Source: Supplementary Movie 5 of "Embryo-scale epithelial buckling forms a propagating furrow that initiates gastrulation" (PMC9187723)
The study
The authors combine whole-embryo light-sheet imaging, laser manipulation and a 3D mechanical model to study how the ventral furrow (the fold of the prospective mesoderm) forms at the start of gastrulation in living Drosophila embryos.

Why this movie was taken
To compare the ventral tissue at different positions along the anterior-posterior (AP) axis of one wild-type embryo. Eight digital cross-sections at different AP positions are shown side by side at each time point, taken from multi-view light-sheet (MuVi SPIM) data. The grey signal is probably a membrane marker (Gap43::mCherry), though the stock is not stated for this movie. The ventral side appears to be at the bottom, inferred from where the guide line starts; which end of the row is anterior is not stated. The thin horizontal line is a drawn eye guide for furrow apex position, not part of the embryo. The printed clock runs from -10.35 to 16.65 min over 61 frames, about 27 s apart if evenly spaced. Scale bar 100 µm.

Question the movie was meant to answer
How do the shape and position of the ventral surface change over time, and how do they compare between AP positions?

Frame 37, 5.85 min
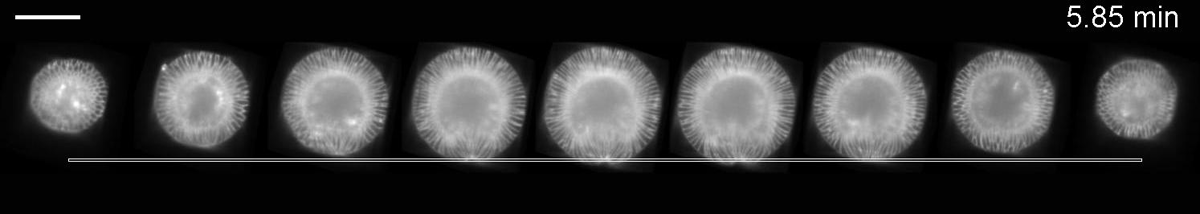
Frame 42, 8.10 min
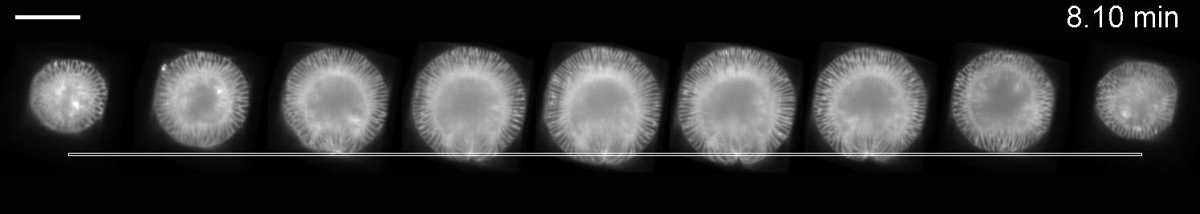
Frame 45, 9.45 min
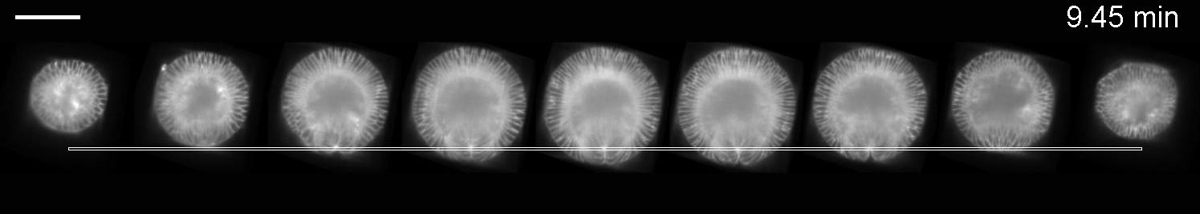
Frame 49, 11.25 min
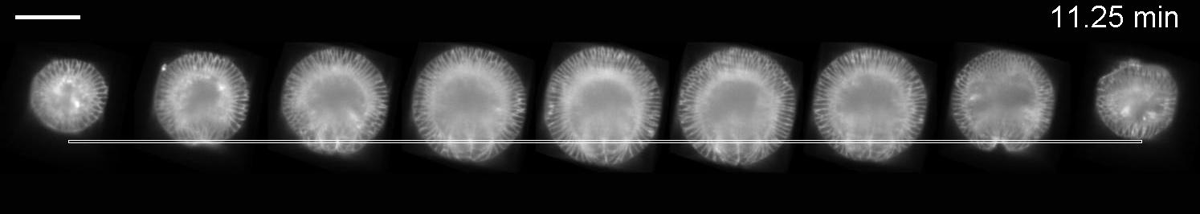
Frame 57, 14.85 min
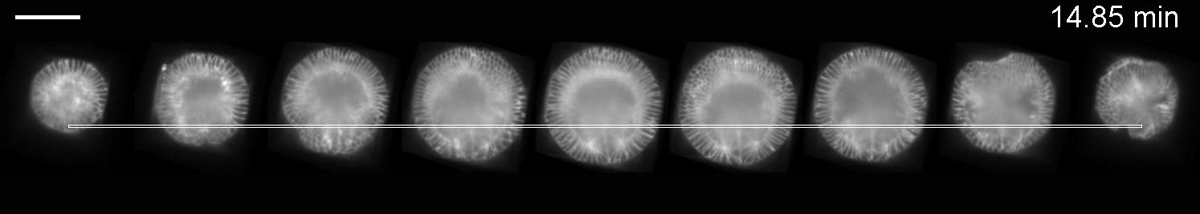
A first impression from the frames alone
Each position seems to start folding when the straight furrow apex reaches its still undeformed surface. The frames show a sequence. Central sections dip by frame 37. The third section from the presumed anterior end converges at about frames 42-45, and the section next to the posterior end notches at frames 47-49. The second section from the anterior end notches at about frames 50-52, and the posterior-most section clefts at about frames 55-57. In each case the visible notch appears close to when the line arrives at that section's surface. Inference: onset may follow egg geometry, with the straightening strip pulling in a region only when it reaches that level, and not only a local clock. A constriction programme graded toward the poles would give a similar order, and the line was drawn to follow the apex, so this is a correlation. It goes further than saying the midline straightens, because it predicts onset time from the initial curvature.

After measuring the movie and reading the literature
Furrow reaches flank positions in geometric order
In one fly embryo the belly fold dents inward first in the middle and later toward the ends, in nearly the order set by each region's distance from the straight fold line, a sequence the source paper already reports and plots; the flank tissue is not undeformed when the line arrives, and what sets the timing was not tested here.

At the start of gastrulation the prospective mesoderm of the fly embryo narrows its outer cell faces and folds inward. The question was whether each position along the egg starts to fold when the straight furrow apex, marked by a drawn line, reaches its still undeformed surface. The causal part could not be tested: nothing here perturbs shape, tension or timing, and the flank data come from one embryo.

The order is real. With the line removed, and line-free Movie 4 of the same embryo used up to frame 44, first 3 um dents came at frames 34-42 in the four central sections, 43 at -100 um, 45 at +150 um and 50 at -150 um. In seven of seven mesodermal sections this follows the initial gap to the line except for one near-tie. The central four are circular, because the line was drawn to the apex, so three sections carry the test.

Coincidence with contact is weaker. Only 3 of 9 sections dent within one frame of the line's arrival; five lag by 3-8 frames, partly because the criterion needs 3 um; the anterior-most never dents although the line passes about 27 um beyond its surface. In the paper's Fig. 4b the +150 um curve rises while the central apex is still about 13 um short of it. A strict contact rule is therefore unlikely.

Nor are surfaces undeformed. In 6 of 6 measurable sections the lateral membranes turn fan-like before the line arrives, at frames 25-26 from -100 to +100 um and 31 at +150 um. A second threshold spreads the first five over frames 21-31, so near-synchrony is only moderately supported. The index is indirect; apical area was not measured.

The authors' explanation fits best: near-uniform constriction, a midline tensed between the polar caps, and a furrow that spreads as the midline straightens. The paper says folds end up 'sequentially reaching the same absolute apex position', citing this movie, with uniform myosin and constriction, and plots it in Fig. 4b and, for six embryos, Supplementary Fig. 3d. That onset order tracks initial depth is close to a corollary of a level straight apex.

What remains is small. One section at +150 um fans later than the middle, so a local delay near the posterior end may contribute; its anterior counterpart is unreadable. Apical areas and myosin beyond 120 um in several embryos would decide it. Shape-altered embryos have been studied for tension and furrow delay, without an axis-wise onset profile in the passages I read.

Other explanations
1. Restatement/circularity (about 80% true in part). With a level straight apex, a section must look dented once the level passes its surface, and the guide was drawn to the apex. For: s4-s7 lie on the line by construction. Against full triviality: a flank could dent early, and x=+150 in Fig. 4b does.
2. Constriction delayed toward the poles (about 45% contributes at +/-150 um). For: s8 half-rise f31 (30-40) against 25-26 in s3-s7, and f38 by the other rule. Against: no half-rise delay at s3 or s7 (2 of 2 sections at +/-100 um); s2 unreadable; paper reports uniform constriction in anterior, mid and posterior 60 um bins whose positions I did not find stated; smaller, more splayed sections weaken the index.
3. Edge of the mesoderm or other movements (about 65% for s1 and s9). s1 never furrows; the s9 cleft is off the midline with shifting tissue, plausibly posterior midgut movement (identity untested).
4. Display artefact (<5%). Central and s3 dents appear in line-free Movie 4 frames; s8, s2 and s9 notches are visible in raw montages.

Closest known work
Nearest: PMC9187723 (source, opened): same movie, sequence, order and explanation. Left over: an explicit onset-versus-gap comparison in one embryo, and a possible later fan onset in one section at +150 um.
PMC5440693 (opened, passages): rounder embryos and widened domains alter tension and delay furrowing; no AP onset profile in the passages read.
PMC4846315 (opened, passages): whole-embryo SPIM with t0 at 20% constriction; quantification of the central 180 um, so no AP propagation in what I read.
PMC8896829 (abstract only): priming stage before folding; no AP comparison in the abstract.

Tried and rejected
Optical-flow closing speed beside the midline: too noisy, dorsal control swings as large as the signal; it gave no support either way. Half-maximum profiles missed narrow central furrows; replaced by minimum edge row within +/-5 px. Half-maximum profiles also showed s3 bulging outward 2-3 px at f37-40, which may be halo from the bright apex. Single-setting fan onset with a 4-sd rule gave f21-38 with none in s1, s2, s9; half-rise over 18 settings was used instead, a choice that favours synchrony. One script returned nothing and was rerun. Movie 6 judged by eye only. Searches found no later AP-onset study.

